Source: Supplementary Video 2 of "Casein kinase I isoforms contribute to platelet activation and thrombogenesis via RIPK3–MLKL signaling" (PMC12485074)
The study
The authors treat human and mouse platelets with drugs that inhibit CK1, a serine/threonine kinase, and test platelet responses in vitro, under flow and in living mice.

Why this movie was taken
It is the drug-treated half of a pair; Supplementary Video 1 is the vehicle (DMSO) control. A 4–5-week-old Swiss albino mouse received the CK1 inhibitor longdaysin (5 mg/kg, intraperitoneal) and was anaesthetised about 30 min later. Circulating platelets were labelled with DyLight 488 anti-GPIbβ antibody (green). A mesenteric arteriole (100–150 µm in diameter) was exteriorised and injured by laying filter paper soaked in 20% ferric chloride on it for 3 min. It was imaged by epifluorescence video microscopy with a monochrome camera. Single panel. Recordings ran for 40 min or until the vessel was blocked; the frames shown have no clock or scale bar, and playback speed is not stated.

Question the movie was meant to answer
With CK1 inhibited, do labelled platelets accumulate in the injured arteriole, and if so when, where, how fast, and does flow stop?

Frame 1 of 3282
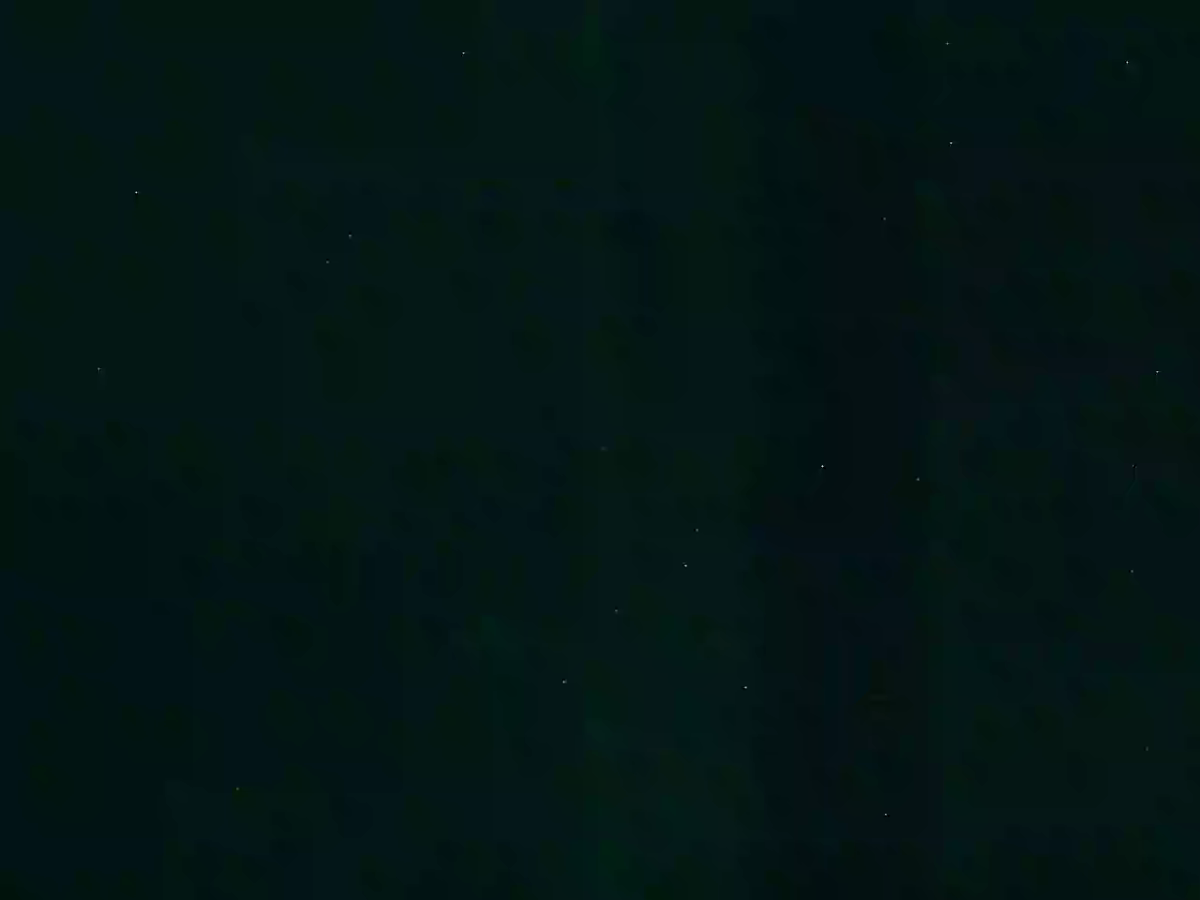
The system is a mesenteric arteriole, an endothelium-lined tube wrapped in smooth muscle that carries blood fast enough to keep the wall under high shear. Intact endothelium holds platelets quiescent with nitric oxide, prostacyclin and CD39. Ferric chloride disrupts that barrier through oxidative damage and red-cell-derived material. In other studies of this model, GPIb–von Willebrand factor tethering then slows platelets, collagen and thrombin activate them, and ADP, thromboxane A2 and integrin αIIbβ3 recruit further layers until the lumen may close. Longdaysin should leave the injury itself unchanged, so the test is whether platelets need CK1 activity to go from adhesion to stable, growing aggregates. The anti-GPIbβ label marks platelets whether resting or activated, so brightness reports local platelet number, not activation.

At this moment no platelet mass is evident. The tissue is almost dark, and only brightening reveals a faint lengthwise band, probably the arteriole, beside a darker strip whose identity is unclear. Slightly brighter patches along the band could be a few early adherent platelets, but compression makes that uncertain, and the isolated pinpoints look like sensor noise. The lumen therefore appears free of a large thrombus, though one still frame cannot show whether blood is flowing.

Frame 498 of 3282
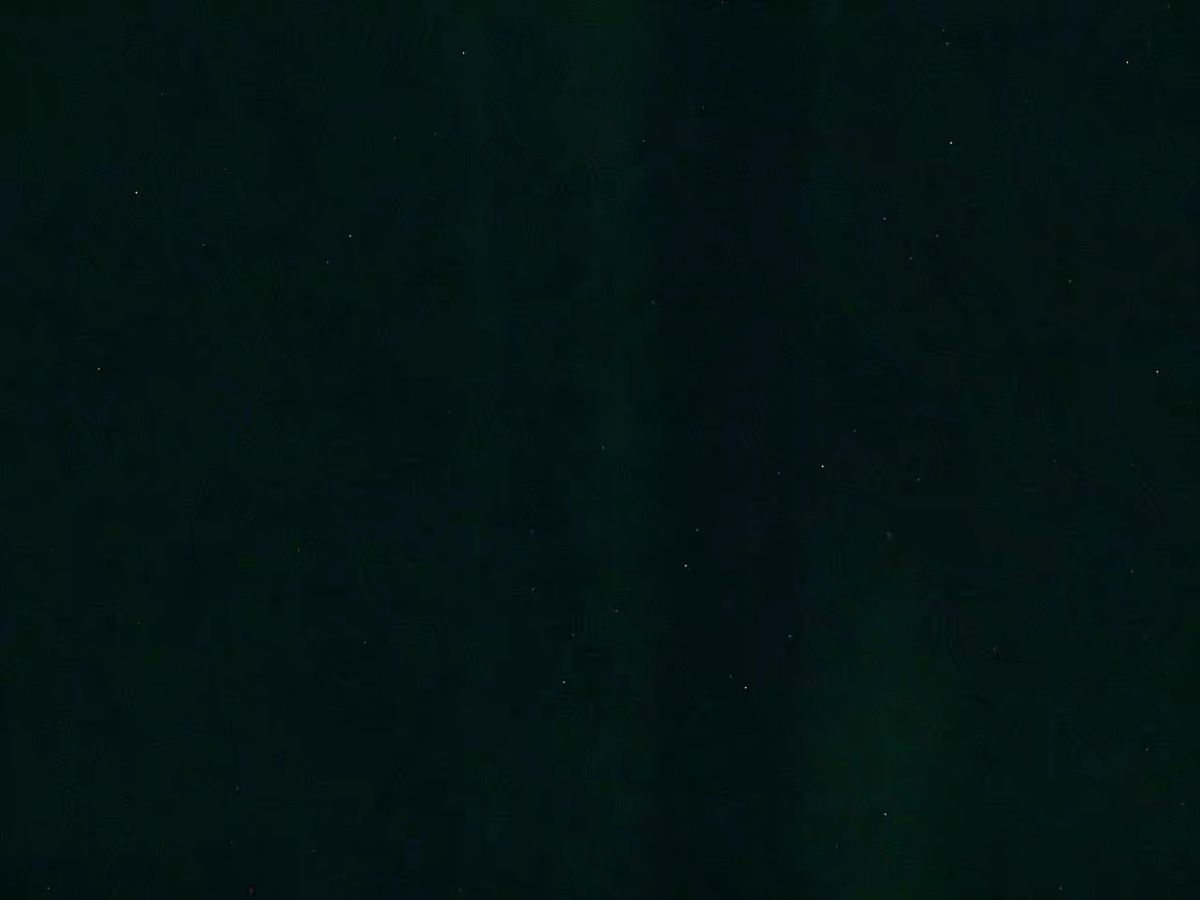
With longdaysin on board, platelets have still not built an obvious obstructing thrombus, but a small local accumulation may be starting. A diffuse patch of anti-GPIbβ signal emerges beside the far edge of the dark strip about two-thirds of the way through this interval, then persists and lengthens along the vessel axis. If it is platelets, they are probably tethering where ferric chloride has exposed von Willebrand factor and collagen, arriving faster than flow removes them. Its blurred outline also fits labelled platelets outside the focal plane or leaking into injured tissue.

The narrow lengthwise band shows no sustained platelet growth. It sharpens, dims slightly in its lower half, and then loses much of its contrast in one step at the very end, when the compressed image refreshes as a whole, so that last fade is not evidence of platelet loss. My earlier reading of the band as the arteriole is less secure, because the dark strip, now edged on both sides, could itself be a vessel whose blood absorbs light. Flow remains unreadable.

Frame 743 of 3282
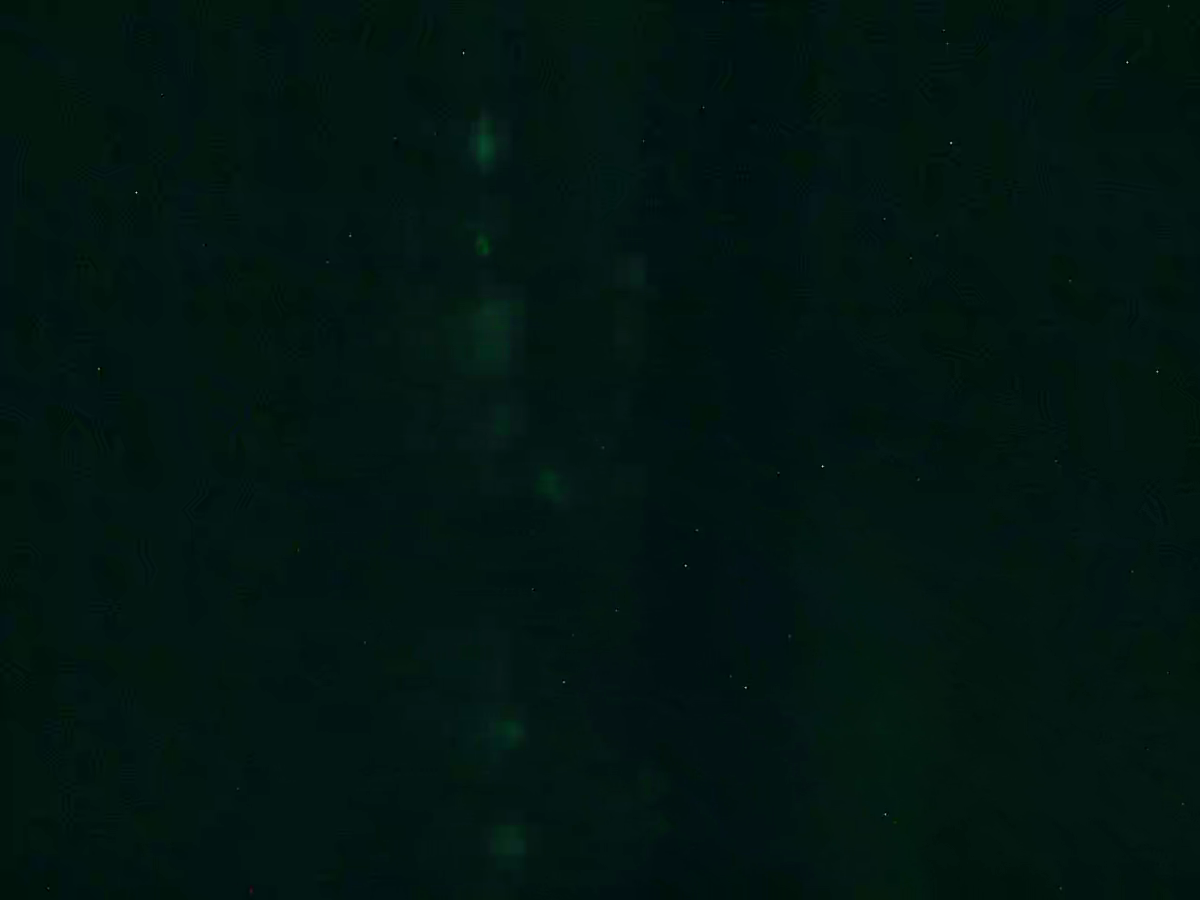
Platelets are now attaching to the injured vessel wall, so longdaysin has not abolished adhesion. Discrete anti-GPIbβ foci appear first low in the vessel, then higher up, and by the end a broken row of them follows one faint lengthwise line, with weaker signal along the opposite line. Several hold position, including an upper one, so these platelets resist being swept away. GPIb and collagen receptors are probably engaging patches of exposed matrix, with integrin αIIbβ3 firming the attachment. The foci look larger than single platelets, suggesting small aggregates, though blur enlarges them.

Some foci dim while others brighten, including a pair near the dark strip that fades. This fits deposition competing with detachment, but the fading could also be platelets leaving focus. No mass spans the lumen.

The paired rows restore my first reading: the arteriole is probably the band beside the dark strip. The diffuse patch across the strip stays level for most of the interval and then weakens mainly in one step, when the whole background also changes brightness. It is therefore not a growing thrombus here, but that drop is no proof that platelets left it.

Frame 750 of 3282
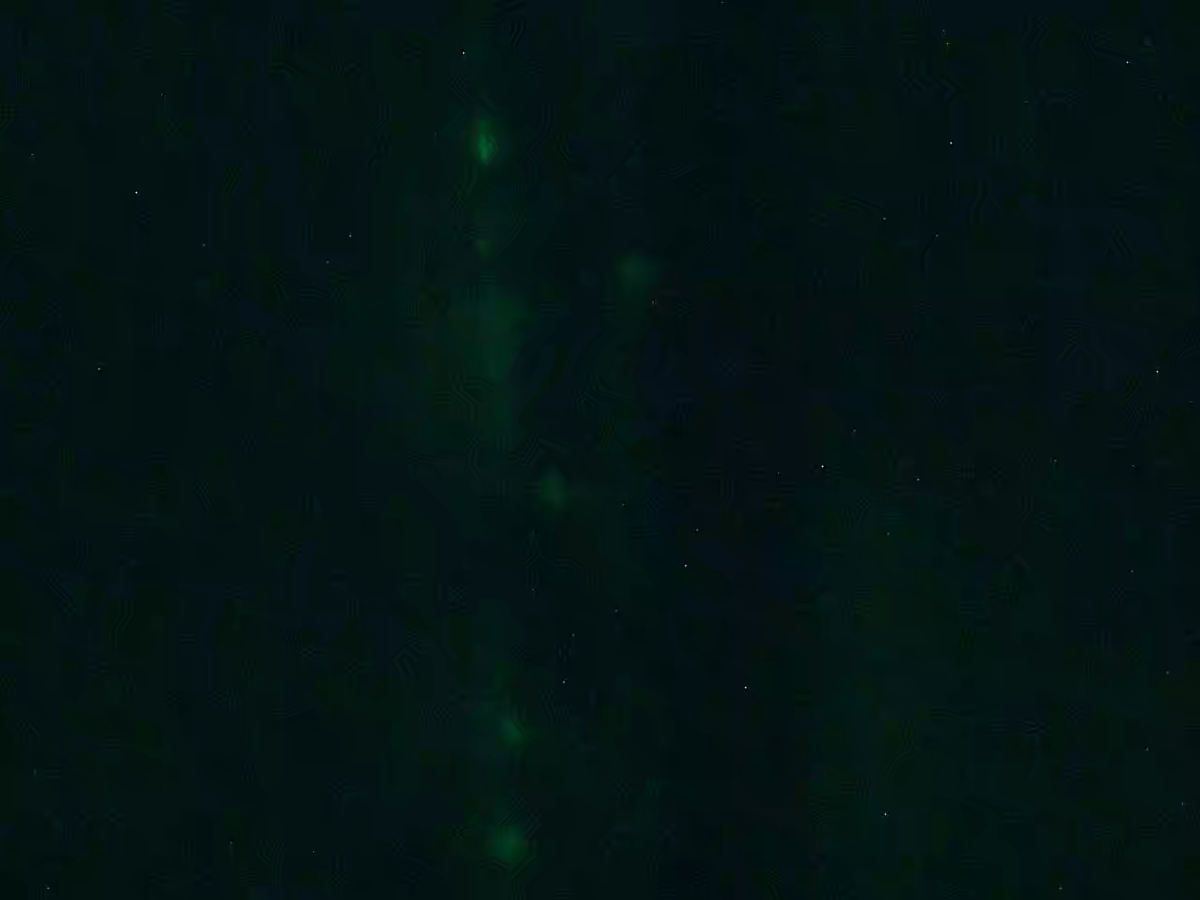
The adherent platelets are essentially holding their ground over this very short interval. The main anti-GPIbβ foci keep their positions along the vessel line, including one between the two lines that probably sits on the near or far face of the wall. Freely flowing platelets would be carried along the vessel, so these are anchored, at least briefly, with CK1 inhibited. This shows attachment, not whether the aggregates can grow or last.

The uppermost focus and one on the opposite line, beside the dark strip, look clearer, while the small focus just below the uppermost one dims. Over so few frames, a sharper compressed image could explain these differences, so I would not call them recruitment or detachment. The clearer focus by the strip also weakens my earlier suggestion that platelets had been lost there. Platelet cover remains patchy, with no mass bridging the lumen.

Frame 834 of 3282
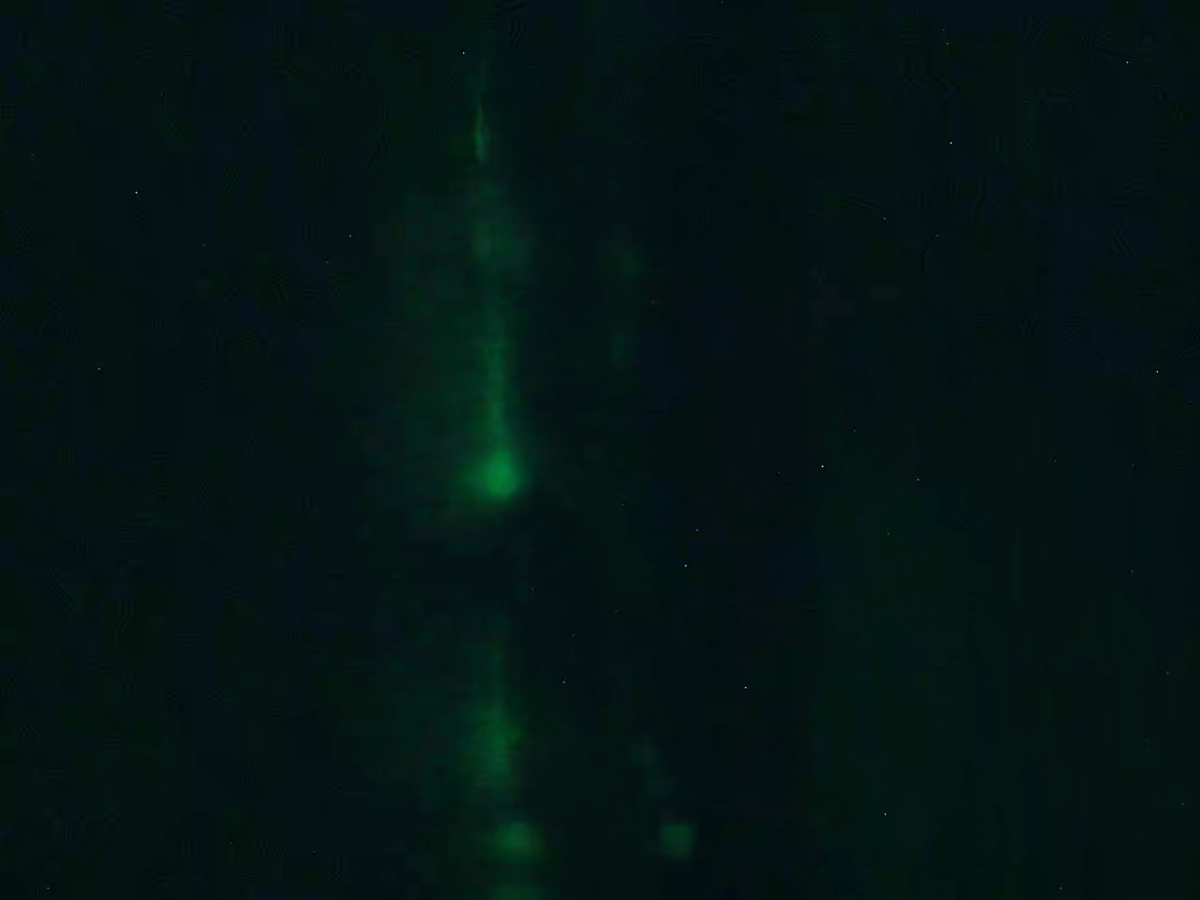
Adherent platelets have moved from scattered attachment to net local growth, so CK1 inhibition at this dose has not prevented them from recruiting more platelets. Along the vessel line away from the dark strip, the anti-GPIbβ signal first fills in as a streak, then concentrates steadily into a bright, blunt lower end. A second aggregate further along the same line also enlarges, then becomes more diffuse. ADP, thromboxane A2 and thrombin are probably activating arriving platelets, with αIIbβ3–fibrinogen bridges holding them together, but the label cannot show this.

Turnover continues: the focus between the two lines disappears early, so its anchorage was temporary, and the one beside the strip fades as another appears lower on that line. Detachment or a focus change could explain either loss.

A dark gap separates the two larger aggregates, perhaps marking less-injured wall or overlying tissue. The glow outside the wall may be scattered light or escaped platelets. Growth remains lopsided, with no mass visibly bridging the lumen.

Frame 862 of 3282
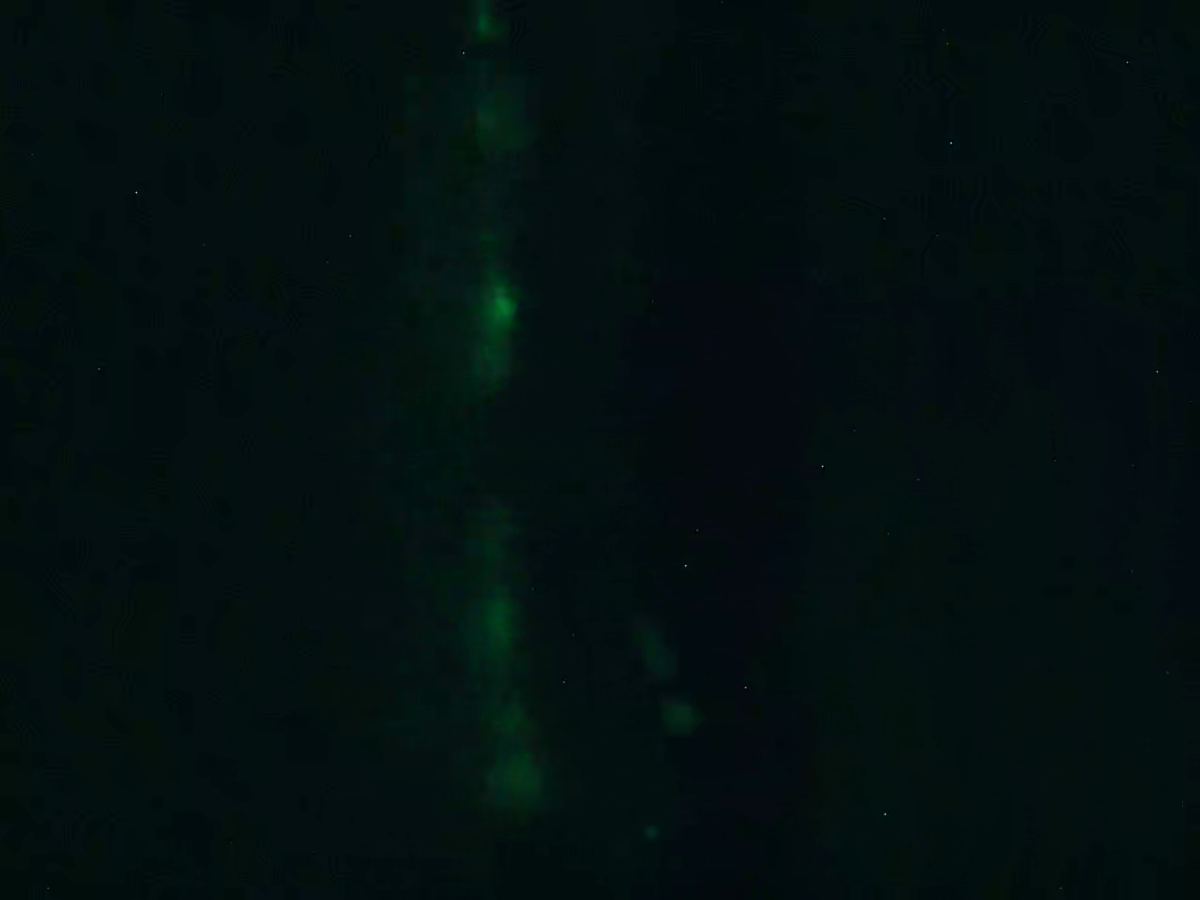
The platelet aggregates remain anchored, while the larger one changes shape. Before the vessel shifts, the whole image darkens in one step, background included, so most of the fading in the streak above the larger aggregate is not platelet loss. Its blunt lower end does narrow and stretch along the wall. After the shift, its brightest point lies farther up the vessel relative to neighbouring foci, with a weaker tail below. Platelets may be leaving the lower edge while others pack or join higher up, though defocus could contribute. CK1 inhibition could weaken cohesion, although remodelling like this also occurs in untreated thrombi.

The apparent upward jump is not platelet migration: the foci on both vessel lines and the dark gap swing one way and then back past their starting point, ending displaced together by about an eighth of the field while the sensor specks stay put, so the tissue or stage moved. The gap therefore belongs to the tissue, and the lowest foci may simply have entered view. Similar shifts might explain some appearances and losses I attributed earlier to turnover.

The platelets still line the wall without visibly bridging the lumen, so occlusion is not evident.

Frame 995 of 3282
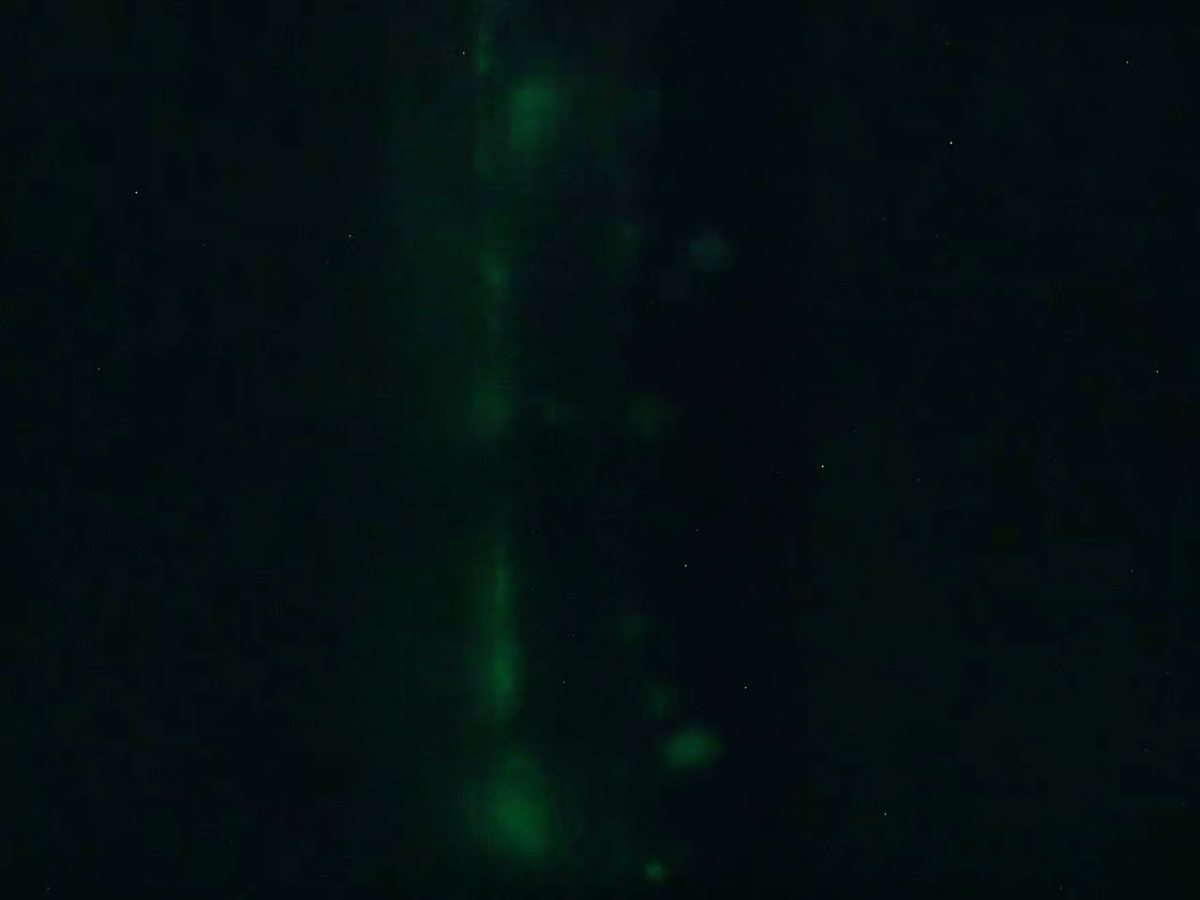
Platelet deposition is spreading along the injured arteriole, but aggregates grow and shrink independently, so overall cover rises without any mass closing the lumen. The tissue first slides back toward its earlier position and then largely stays there, making later changes easier to trust. On the line beyond the dark gap, the lowest aggregate becomes larger and brighter. Near the top, a new broad mass appears late on the lumen side of the same line. The formerly dominant aggregate regains its lower end, then loses most of its signal.

Beside the dark strip, one focus brightens and fades as its close neighbour brightens; another rises and falls farther up, and a faint one follows above it. Because close neighbours change oppositely, simple defocus is less likely, although tilt or local movement remains possible. Platelets are probably still being recruited while loosely held outer ones detach. CK1 inhibition might weaken the contacts that retain them, but untreated arterial thrombi also shed platelets, so this movie alone cannot assign the instability to longdaysin.

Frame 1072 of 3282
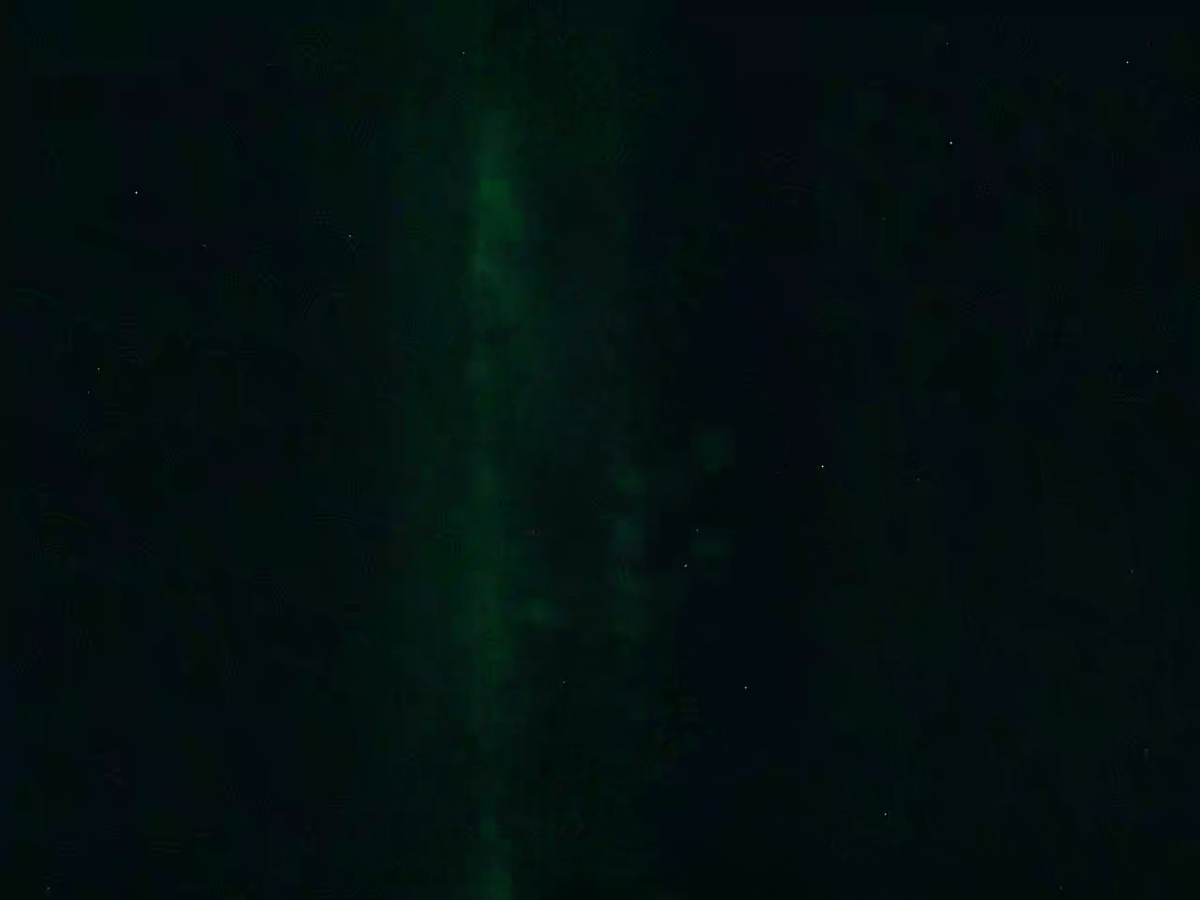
Platelets stay anchored in patches while aggregates keep rearranging, and at the end the tissue abruptly shifts along the vessel axis. Before that shift, the broad lumen-side mass near the top persists, then loses much of its anti-GPIbβ signal, and the lowest aggregate also dims. Meanwhile, the streak above the lowest aggregate fades in its upper part but brightens at its lower end, and a small focus between the two vessel lines strengthens. These opposite changes suggest local platelet loss and gain, with loosely held outer platelets probably shedding, although uneven focus could contribute.

The abrupt disappearance of the lower aggregates is not embolization: several neighbouring foci move together by a similar distance while sensor specks stay put. The lowest aggregate and its neighbour by the dark strip probably left view, while the bright upper streak largely entered it. Extra faint foci by the strip could be new deposits or newly in focus. Platelet cover remains discontinuous, with no visible occlusion; flow cannot be judged.

